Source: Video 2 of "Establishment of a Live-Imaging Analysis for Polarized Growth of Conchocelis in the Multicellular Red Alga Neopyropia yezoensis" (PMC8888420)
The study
The authors set up live imaging of conchocelis, the filamentous stage of the marine red alga Neopyropia yezoensis (strain U-51), to study tip growth and cell division in the apical cells at the ends of the filaments.

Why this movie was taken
It is part of the basic description of living apical cells (it corresponds to Figure 1B), with no drug treatment or added dye described for it. It is a single panel merging bright field (gray) with chloroplast autofluorescence (red, 561 nm excitation; the chloroplast contains the pigment phycoerythrin). The rounded end of the apical cell is called the apical dome. Images are spinning-disc confocal maximum projections of 11 planes 1 µm apart, taken every 3 min; the printed clock runs from 0 to 240 min over 81 frames. No scale bar is visible in the first and last frames, and the pixel size is not stated.

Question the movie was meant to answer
How do the outline of the apical cell and the shape and position of its chloroplast behave over time?

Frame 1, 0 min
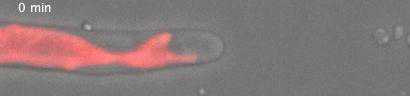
This is the living apical cell of a conchocelis filament, the cell that lengthens the filament and divides to add new cells behind it. In walled tip-growing cells generally, turgor drives expansion while secretion delivers membrane and wall material to a small, yielding apex; the flanks stiffen and hold a tube. Here the apical dome is presumably that growth zone, and the movie asks whether it advances while keeping its shape, and how the chloroplast behaves as the cell extends. The chloroplast reports itself by autofluorescence, its phycoerythrin absorbing the 561 nm excitation, so no dye is needed.

At the start the cell is a smooth-walled cylinder with a rounded, intact dome, a form consistent with polarized growth, although one frame cannot show that it is growing. The chloroplast is already polarized: it nearly fills the rear of the visible cell, narrows to a waist, then widens into a forward part with a blunt lobe and a thin finger reaching along one flank. The dome ahead holds cytoplasm but no detectable chloroplast, perhaps leaving room for secretory traffic. The clear spaces beside the waist probably contain vacuole or the nucleus, neither of which is labelled. No cross-wall is visible, and the cell's rear lies outside the field.

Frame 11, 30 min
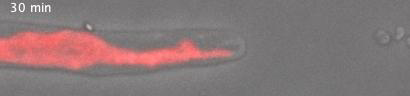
The apical cell is growing at its tip: the dome advances steadily by about half a cell width in 30 min and stays rounded. A particle lying against the flank barely moves while the dome pulls away from it, so new surface is being added ahead of it, as expected if secretion and wall yielding are concentrated at the apex under turgor.

The chloroplast does not simply ride along. Its finger shoots almost to the dome's inner edge by 6 min, draws back by 15 min, then re-extends by 21 min and keeps pace with the tip. These excursions outrun the dome and reverse, so something other than growth moves the chloroplast, probably cytoskeletal pulling or cytoplasmic flow. Meanwhile its side lobe shrinks to a small bump, though turning along the viewing axis could mimic some of this in projection, and the waist becomes a longer strand.

The finger enters the dome only as a thin strip, covering no more than about a tenth of its projected area. Most of the dome therefore stays free of chloroplast, and my suggestion of space left for secretory traffic remains possible but untested.

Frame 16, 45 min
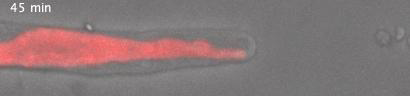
The tip keeps growing at an unchanged pace while the chloroplast inside remodels much faster. The dome advances about a quarter of a cell width in 15 min, rounded throughout. The flank particle and the gentle bulge in the opposite flank both keep their places, so the older wall is not carried forward and expansion remains apical.

The chloroplast finger withdraws by 33 min, nearly reaches the apex at 39, pulls back at 42 and returns by 45. The dome shows no matching pauses or surges, so tip growth evidently does not need continuous chloroplast contact. My statement that the finger "keeps pace with the tip" held only briefly.

The wide rear body also shifts forward: its front shoulder jumps ahead between 33 and 36 min, many times faster than the dome, and by 45 min the thin waist has become a broad, tapering bridge. The clear space beside the waist shrinks accordingly. Behind the body, the plastid tapers from about 33 min and comes off the particle-side flank, opening a new clear space at the rear. Probably cytoskeletal forces or cytoplasmic flow redistribute this deformable plastid toward the tip, though rotation could exaggerate the change in projection.

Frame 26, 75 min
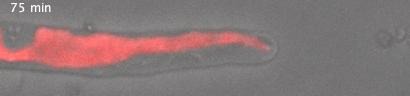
The cell keeps extending at its tip at the same pace, about half a cell width in 30 min, and the rounded dome advances away from the stationary flank particle without pauses. The chloroplast finger now stays close behind the apex in place of the earlier lunges and retreats, but it crosses from one flank to the other between 54 and 60 min. The dome does not bend to follow it, so finger position does not seem to steer growth.

The larger change is at the rear, where the already tapered chloroplast narrows to a strand by 54 min and the body in front of it gains a steep rear shoulder, leaving a clear pocket beside the strand. From 57 min chloroplast reappears behind the pocket, so this is a notch in one connected plastid, not its rear end. The shoulder slips backward by 66 min, then moves forward again, while the strand shifts to mid-cell at 69 min and back toward the flank by 75. The plastid is probably being pulled or pushed around an unlabelled compartment, possibly vacuole or nucleus; granules are visible there at 75 min. No cross-wall appears, so this is not evidence of division. The broad bridge seen at 45 min was also temporary.

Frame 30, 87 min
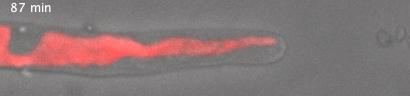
The apical cell keeps extending at about its earlier pace, with a rounded dome, while its chloroplast writhes inside it. The finger swings toward the opposite flank by 81 min, when it nearly touches the apex. It swings back by 84 min, and by 87 it trails slightly as the dome advances. The dome neither turns nor stalls, again suggesting that finger position does not steer growth. Behind the finger, bends and thinnings shift every few minutes, and a new narrow neck sits ahead of the main body at 87 min. Cytoskeletal forces or cytoplasmic flow probably bend the plastid, with some rotation possible.

At the rear, the clear pocket persists and drifts forward after 81 min, covering roughly the tip's advance over the interval while the flank particle stays put. More chloroplast enters view behind it, still joined by the strand. The pocket's contents may be carried forward with the growing tip, as a nucleus or vacuole might be, but its identity is unproven. A bright granule there from 84 min is equally unidentified.

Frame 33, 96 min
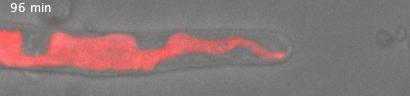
The apical cell keeps growing at its earlier pace, its rounded dome advancing from the fixed flank particle, while its chloroplast is reshaped at both ends. The finger catches up with the apex by 93 min, then bends sharply to the opposite flank within 3 min. Its serpentine form at 96 min suggests a flexible strand being pulled or buckled by cytoskeletal forces or flow; the dome again neither turns nor pauses.

The main chloroplast body pushes its shoulder forward along one flank faster than the tip grows, and by 96 min a second, steep-sided clear notch has opened against the other flank. Displaced cytoplasm or an unlabelled compartment may fill it, though rotation could sharpen its outline.

The rear pocket's front edge roughly matches the tip's advance, but the chloroplast behind moves faster and narrows it. That refines my idea of simple forward carriage. A bright granule, probably the same one, crosses the pocket to the connecting strand by 93 min, so at least part of the pocket is fluid enough for movement. Its identity remains open.

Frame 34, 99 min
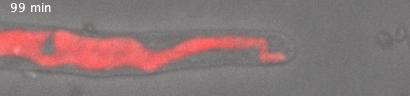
The chloroplast's rear portion surges forward and almost fills the clear pocket within 3 min, leaving a small teardrop gap. The pocket's front edge advances only slightly, so it closes mainly from behind. At the same time, the rear portion draws away from the opposite flank, where a new clear strip opens. Cytoplasm or an unlabelled compartment has probably been displaced around the moving plastid, which weakens my picture of a pocket with stable contents carried forward with the tip. Chloroplast lying above or below could also hide those contents in projection.

The finger's serpentine bends straighten along one flank, then it kinks sharply across the cell just behind the apex, though image compression probably squares off the corner. Its end hardly advances while the dome creeps forward at about its usual pace, still rounded. This fits local pulling or buckling of a flexible plastid, independent of tip growth. The forward notch has relaxed into a gentler slope, so its steep-sided form was short-lived.

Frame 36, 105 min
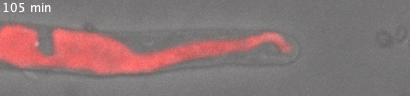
The chloroplast swings sideways in the cell and its rear pocket reopens, while tip growth continues at about its earlier pace behind a rounded dome. By 102 min the rear portion has pulled back from the nearly closed pocket, leaving a steep-sided gap bridged by a strand along one flank. The gap is only about three-fifths as wide as at 96 min, because the rear portion does not retreat all the way while the pocket's front edge stays close to where it was. It then holds its position to 105 min. This suggests that a persistent compartment, perhaps nucleus or vacuole, was squeezed or covered at 99 min, so my inference that its contents were displaced was too strong. A bright granule lies at the gap's rear edge by 105 min.

The main body loses its wavy margin and settles against the flank where a clear strip had opened, while its forward shoulder slopes back from the opposite flank and the clear space there enlarges. Cytoplasm probably exchanges sides with the plastid, though rotation could contribute. The finger's kink relaxes into a smooth hook; its end stalls until 102 min, then catches up with the apex, as expected of a flexible plastid released from buckling or pulled forward.

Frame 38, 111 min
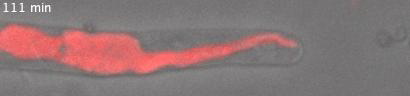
The chloroplast's rear pocket closes again while the dome, still rounded, advances at about its usual rate. By 108 min the plastid spans the former gap, leaving only a small mid-cell hole, and its rear portion leaves the opposite flank. Closure and flank retreat also coincided at 99 min, so this looks like a repeating sideways swing or roll of a plastid wrapped around something unlabelled. That gives rotation more weight than I had allowed, since in projection it could open and shut the pocket without moving its contents.

The remaining hole then travels forward several times faster than the tip, so the pocket's steady position was brief. By 111 min the plastid pinches to a neck there but remains joined, and I see no cross-wall.

Ahead, the main body bulges into a steep shoulder against the flank by 111 min. The finger bends sharply at 108, then smooths and thins with its end near the apex, probably pulled or carried by flow.

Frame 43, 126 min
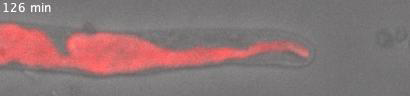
The dome keeps advancing at its usual pace, about a quarter of a cell width in 15 min, and stays rounded while the chloroplast repeats earlier movements. By 114 min the small hole at the neck has become a deep cleft open to the particle-side flank, as the plastid behind it starts to settle back toward the opposite flank; it lies against that flank again by 123. Opening and return again go together, supporting a swing or roll. The cleft widens by 117 min and then changes shape from frame to frame without closing. Its front edge drifts forward at roughly the tip's pace, and the rear portion follows. A strand still joins both parts, with no cross-wall, so this is not evidence of plastid or cell division.

Ahead, the steep shoulder relaxes into a long taper. The finger's end stalls from 117 to 123 min as the finger bends near the apex, then straightens and catches up by 126. This repeats the stall and release seen around 99–105 min, probably buckling relieved by pulling or flow, while growth continues unaffected.

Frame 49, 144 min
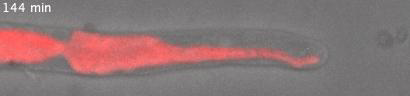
The chloroplast's one-sided cleft becomes a waist while the dome, still rounded, advances at its usual pace, about three-tenths of a cell width in 18 min. By 132 min the cleft has widened and the bridge has left the flank opposite the particle, so clear space lies on both sides. The bridge keeps drifting toward the particle side, and by 144 min it has shortened to a neck where the tapered rear portion meets the blunt forward body. It does not thin, staying about a third of the cell width throughout. Chloroplast division could begin with such a waist, but stretching or rolling around an unlabelled compartment fits a bridge that moves sideways without tightening; the two parts remain joined and no cross-wall is visible. The waist makes little net progress, so the cleft's earlier drift at the tip's pace did not last.

The main body's front shoulder surges forward between 135 and 138 min, far faster than the tip, then slips partly back. The finger bends toward the particle-side flank at 135, straightens, then lies along the opposite flank from 141 to 144, trailing the apex slightly. The dome does not follow these movements, which again fits cytoskeletal forces or flow acting independently of growth.

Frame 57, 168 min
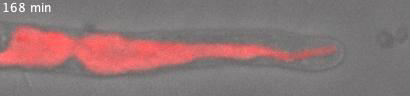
The apical cell keeps growing at its usual pace, its rounded dome advancing about two-fifths of a cell width in 24 min while the flank particle stays put. The chloroplast's waist persists but does not tighten: it keeps about a third of the cell width to 165 min while it lengthens into a longer bridge from 153 to 162, then shortens and is broader at 168. That weakens the division reading I raised at 144 min and favours reversible stretching or rolling. The waist slips back slightly at first, then moves forward in steps, on average at about three-quarters of the tip's pace, so the plastid is not simply towed by the dome.

From 156 min a second clear space appears behind the rear portion on the particle-side flank, setting off a lobe that remains joined on both sides. Its contents are unlabelled, and no cross-wall is visible.

Ahead, the main body's shoulder moves forward by 153 min, then relaxes by 168 into a taper feeding the finger. The finger kinks at 156 and straightens by 159, again without deflecting the dome, probably through cytoskeletal forces or flow.

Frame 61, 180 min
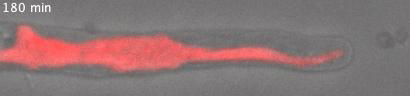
The chloroplast's waist fills out while the cell keeps growing at its usual pace: the rounded dome advances about a fifth of a cell width in 12 min. The waist is a wide bridge by 171 min, more than half the cell width, and stays so, further weakening the division reading. It moves forward only in the first 3 min and then holds its place, as expected if the plastid shifts in steps instead of being towed by the tip. Behind it, the rear portion slopes away from the particle-side flank until only a pointed lobe reaches it. The granule-containing space behind that lobe persists, perhaps a compartment the plastid wraps around.

The main body gathers a steep front shoulder at 171 min, loses it by 174 and rebuilds it by 180, leaving a longer, thinner finger ahead. The finger arches at 171 while its end stalls, reaches nearly to the apex at 174, then slips back. This again suggests buckling and release by cytoskeletal forces or flow, without deflecting the dome.

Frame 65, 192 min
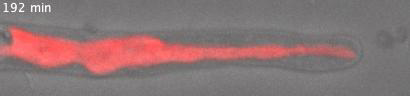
The apical cell keeps growing at its usual pace, its rounded dome advancing about a fifth of a cell width in 12 min, while much of the chloroplast behind the finger shifts backward. The rear lobe broadens along the particle-side flank and slips rearward by 186 min, crowding the granule-containing space. The main body also retracts: its bulge against the opposite flank moves back until, by 192 min, it is a blunt lobe just ahead of the waist. The waist narrows at 183 min, then partly refills in place, again reversible. Plastid material is evidently moved both ways, probably by cytoskeletal forces or flow, though rolling could contribute.

In the finger, a bend against the opposite flank travels toward the apex between 183 and 189 min, several times faster than the dome, then straightens by 192. The end stays close behind the apex throughout, so bending need not stall it, which loosens the stall-and-release link I drew earlier. The travelling bend suggests a force or slack passing along the finger, and growth proceeds undeflected.

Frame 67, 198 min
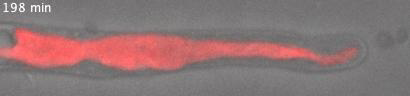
The apical cell's chloroplast now surges forward again, reversing the retreat seen at 192 min, while the tip extends at its usual pace, about a tenth of a cell width in 6 min. The main body fills out within 3 min, and by 198 its bulge against the opposite flank has spread and moved ahead many times faster than the dome. The waist shifts forward only slightly and stays joined, so plastid material is probably redistributed within the front portion by cytoskeletal forces or flow, with some rolling possible.

The finger buckles toward the opposite flank just behind the apex and its end turns toward the particle-side flank. That end hardly advances as the dome moves on, so bending and stalling coincide again, as if the finger were compressed from behind by the surge. The dome stays rounded and undeflected.

At the rear, a smooth, round-edged clear compartment comes into view and the plastid's edge curves around it. This supports wrapping around a real structure, perhaps a vacuole or nucleus, though it remains unlabelled.

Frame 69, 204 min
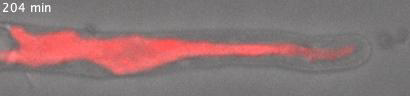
The apical cell's chloroplast reverses its surge: the main body draws back from the tip while the dome, still rounded, advances at its usual pace, about a tenth of a cell width in 6 min. The bulge against the flank opposite the particle retreats by more than a cell width in two steps and ends as a steep, pointed lobe, leaving a long, gradual taper ahead. Such rapid reversal points to cytoskeletal forces or flow moving plastid material, with rolling possible.

The finger straightens along most of its length and thins, keeping a small kink near the apex. Its end stalls, then slips slightly back, so the gap to the dome widens. Stalling during retreat as well as surge weakens my idea that compression from behind holds the end back; here it is probably being pulled.

At the rear, a new lobe meets the particle-side flank and makes the waist shallower there. The clear compartment pushes further forward between two plastid arms, which supports wrapping around it.

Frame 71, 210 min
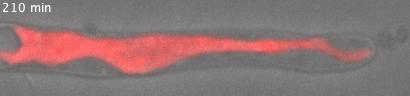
The apical cell's chloroplast swings forward again while its dome, still rounded, advances at the usual pace, about an eighth of a cell width in 6 min. By 207 min the main body's lobe on the flank opposite the particle moves ahead about half a cell width and a steep shoulder forms on the other flank. By 210 the lobe has stopped and the shoulder has relaxed into a taper, so the surge comes in one quick step, probably driven by cytoskeletal forces or flow, with rolling possible.

The finger's end lunges with the body, closing much of its gap to the apex, then keeps pace with the dome while the finger bends sharply across the cell. Surge, bending and stalling are therefore not reliably linked, contrary to my compression idea at 198 min.

At the rear, the clear compartment's smooth, rounded front sits in a concave plastid edge and barely advances. That strengthens wrapping around a discrete structure, possibly a vacuole or nucleus. The waist stays joined.

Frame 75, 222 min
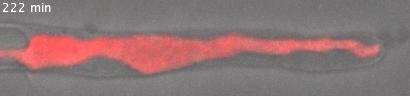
The apical cell's chloroplast shifts forward largely as a unit, after first slipping back. From 210 to 216 min the waist drifts slightly rearward and the finger's end stalls while the finger straightens, then kinks. By 219 min the waist, the finger's end and the edge around the rear clear compartment have all stepped forward faster than the tip, although the lobe on the flank opposite the particle follows only by 222. This points to cytoskeletal pulling or flow acting along much of the plastid. A bend also forms against the particle-side flank ahead of the main body. The dome, still rounded, advances at its usual pace, about a fifth of a cell width in 12 min.

At the rear, the particle-side arm withdraws, leaving only a thin strand past the clear compartment. My "wrapping" is therefore not a stable embrace. The compartment's net advance nearly matches the tip's, and its elongated shape now fits a vacuole better than a compact nucleus, though it remains unlabelled.

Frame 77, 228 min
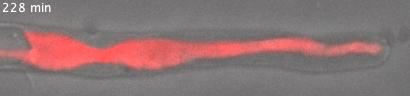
The apical cell's chloroplast swings its waist away from the particle-side flank toward the opposite one, while the dome, still rounded, advances at about its usual pace, roughly a tenth of a cell width in 6 min. The bridge begins to shift by 225 min and by 228 has clear space on both sides and is modestly thinner. The main body also pulls in from both flanks to a more compact, spindle-like form. A sideways swing or roll with some stretching explains this better than division, since earlier waists refilled and the parts stay joined.

The finger straightens by 225 min, then bends again by 228 while its end hardly advances, so the gap to the dome widens. Cytoskeletal forces or flow probably bend it independently of growth.

At the rear, the plastid slips slightly back and sends a pointed arm along the particle-side flank. The clear compartment therefore fails to keep the tip's pace here, so its near match with the tip by 222 min was temporary.

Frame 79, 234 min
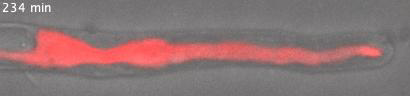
The apical cell's rear clear compartment moves forward two to three times as far as its tip, while the rounded dome keeps its usual pace, roughly a tenth of a cell width in 6 min. The compartment's smooth front and a bright granule lying within its outline advance together, mostly by 231 min, and the plastid arm that had pointed back along the particle-side flank retreats before them into a steep edge. This joint movement strengthens the case for a discrete body, probably a vacuole or nucleus, moved in steps by cytoskeletal forces or flow and not simply carried with the tip.

Ahead, the main body slims and the finger behind the apex broadens by 231 min, so plastid material has probably spread forward, though rolling could contribute. The finger's end lunges almost to the dome, then falls back by 234 as the finger sags toward the opposite flank and the main body rebuilds a shoulder on the particle side. The waist lengthens, then shortens without tightening progressively, again unlike division.

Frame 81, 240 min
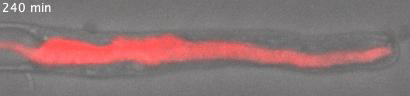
The apical cell's chloroplast partly refills its waist and spreads forward by 237 min, while the rounded dome keeps its usual pace, about a tenth of a cell width in 6 min. The bridge swings toward the particle side at 237 and back by 240, thickening to nearly half the cell width, with a shallow notch left on the particle-side flank. The main body rebuilds a steep shoulder ahead of that notch. The finger's end closes part of its gap by 237, then keeps pace with the dome even as the finger bows to the opposite flank.

At the rear, the connecting strand swings from the opposite flank to mid-cell by 240, with rounded clear space now on both sides. One large vacuole crossed by the strand could explain this, as could two compartments; neither is labelled.

Across the movie, steady tip growth preserves the dome while the chloroplast stays continuous in projection and polarized toward it, reshaping reversibly. Cytoskeletal forces or flow remain probable but untested drivers; no cell division was visible.

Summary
The conchocelis apical cell elongates at its tip, probably by turgor-driven expansion of a yielding apex supplied by secretion, although neither was tested here. From 0 to 240 min the dome advanced about four widths of the older tube at a constant pace, while a particle and the wall's bends behind the dome kept their places, so new surface was added near the apex.

The single continuous-looking chloroplast sends a thin finger toward the apex. This finger lunged and withdrew (6–45 min), crossed the cell (54–60), buckled (96–105) and carried a travelling bend (183–189). Behind it, the main body surged and retreated faster than the dome moved (192–210). One constriction can be followed from 54 to 240 min, first a one-sided pocket, then a two-sided waist. It widened, narrowed and swung sideways but never separated, and it moved forward in steps by about two cell widths, roughly two-thirds of the tip's average pace. The main body lagged too, so the finger and taper ahead of it lengthened. Cytoskeletal forces or cytoplasmic flow probably move the plastid, though rolling can exaggerate shape changes in projection. No cross-wall appeared; in the study's companion movies of dividing cells, a partition forms across the cell and the plastid parts there.

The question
The apical cell kept a smooth, tubular outline and a rounded dome while lengthening steadily (compare 0, 96, 144, 204 and 240 min), although the new tube is about a quarter narrower than the older part. Its chloroplast stayed polarized toward the tip and, after the first minutes, usually ended close behind the apex, but its shape changed within single 3 min intervals: serpentine at 96, waisted at 144, a long taper at 204, a broader band at 240.

The movie answers the descriptive question clearly for outline and projected position in this one cell. It answers only partly for true three-dimensional shape, because a maximum projection cannot separate rolling from deformation. Mechanism and behaviour through division are not answered.

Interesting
1. Chloroplast motion seems uncoupled from growth rate: the dome's 3 min steps show no relation to how far the finger lags behind it. I am fairly sure of the pattern, not the cause. In the study's movie of cells with cytoskeletal drugs, chloroplast mobility differs more than twofold between cells, but the treatments are not printed on it. Actin inhibitors also shorten conchocelis branches (PMC12299721), so a graded dose, with both motions tracked, would be needed to separate them. Chloroplasts of some red algae move in response to light (PMC4853393), so imaging light should be varied too.

2. A smooth-edged compartment behind the plastid moved forward in steps, notably at 228–234 min with a granule. Its elongated outline suggests a vacuole more than a nucleus; its discreteness is likely, its identity unknown. Vacuole and DNA dyes, with optical sections, could identify it and show whether the travelling waist forms around a second body.

3. The new tube meanders slightly (204 and 240 min). Averaged over tens of minutes, the dome tended to turn away from the flank the finger occupied, so the plastid does not appear to draw growth toward itself. With only a few slow swings in one cell, this could be chance, or a plastid that bends less than the tube. Confidence is low. Measuring dome direction against time-averaged finger position in many cells, then displacing the plastid by optical trapping or centrifugation, would test this.

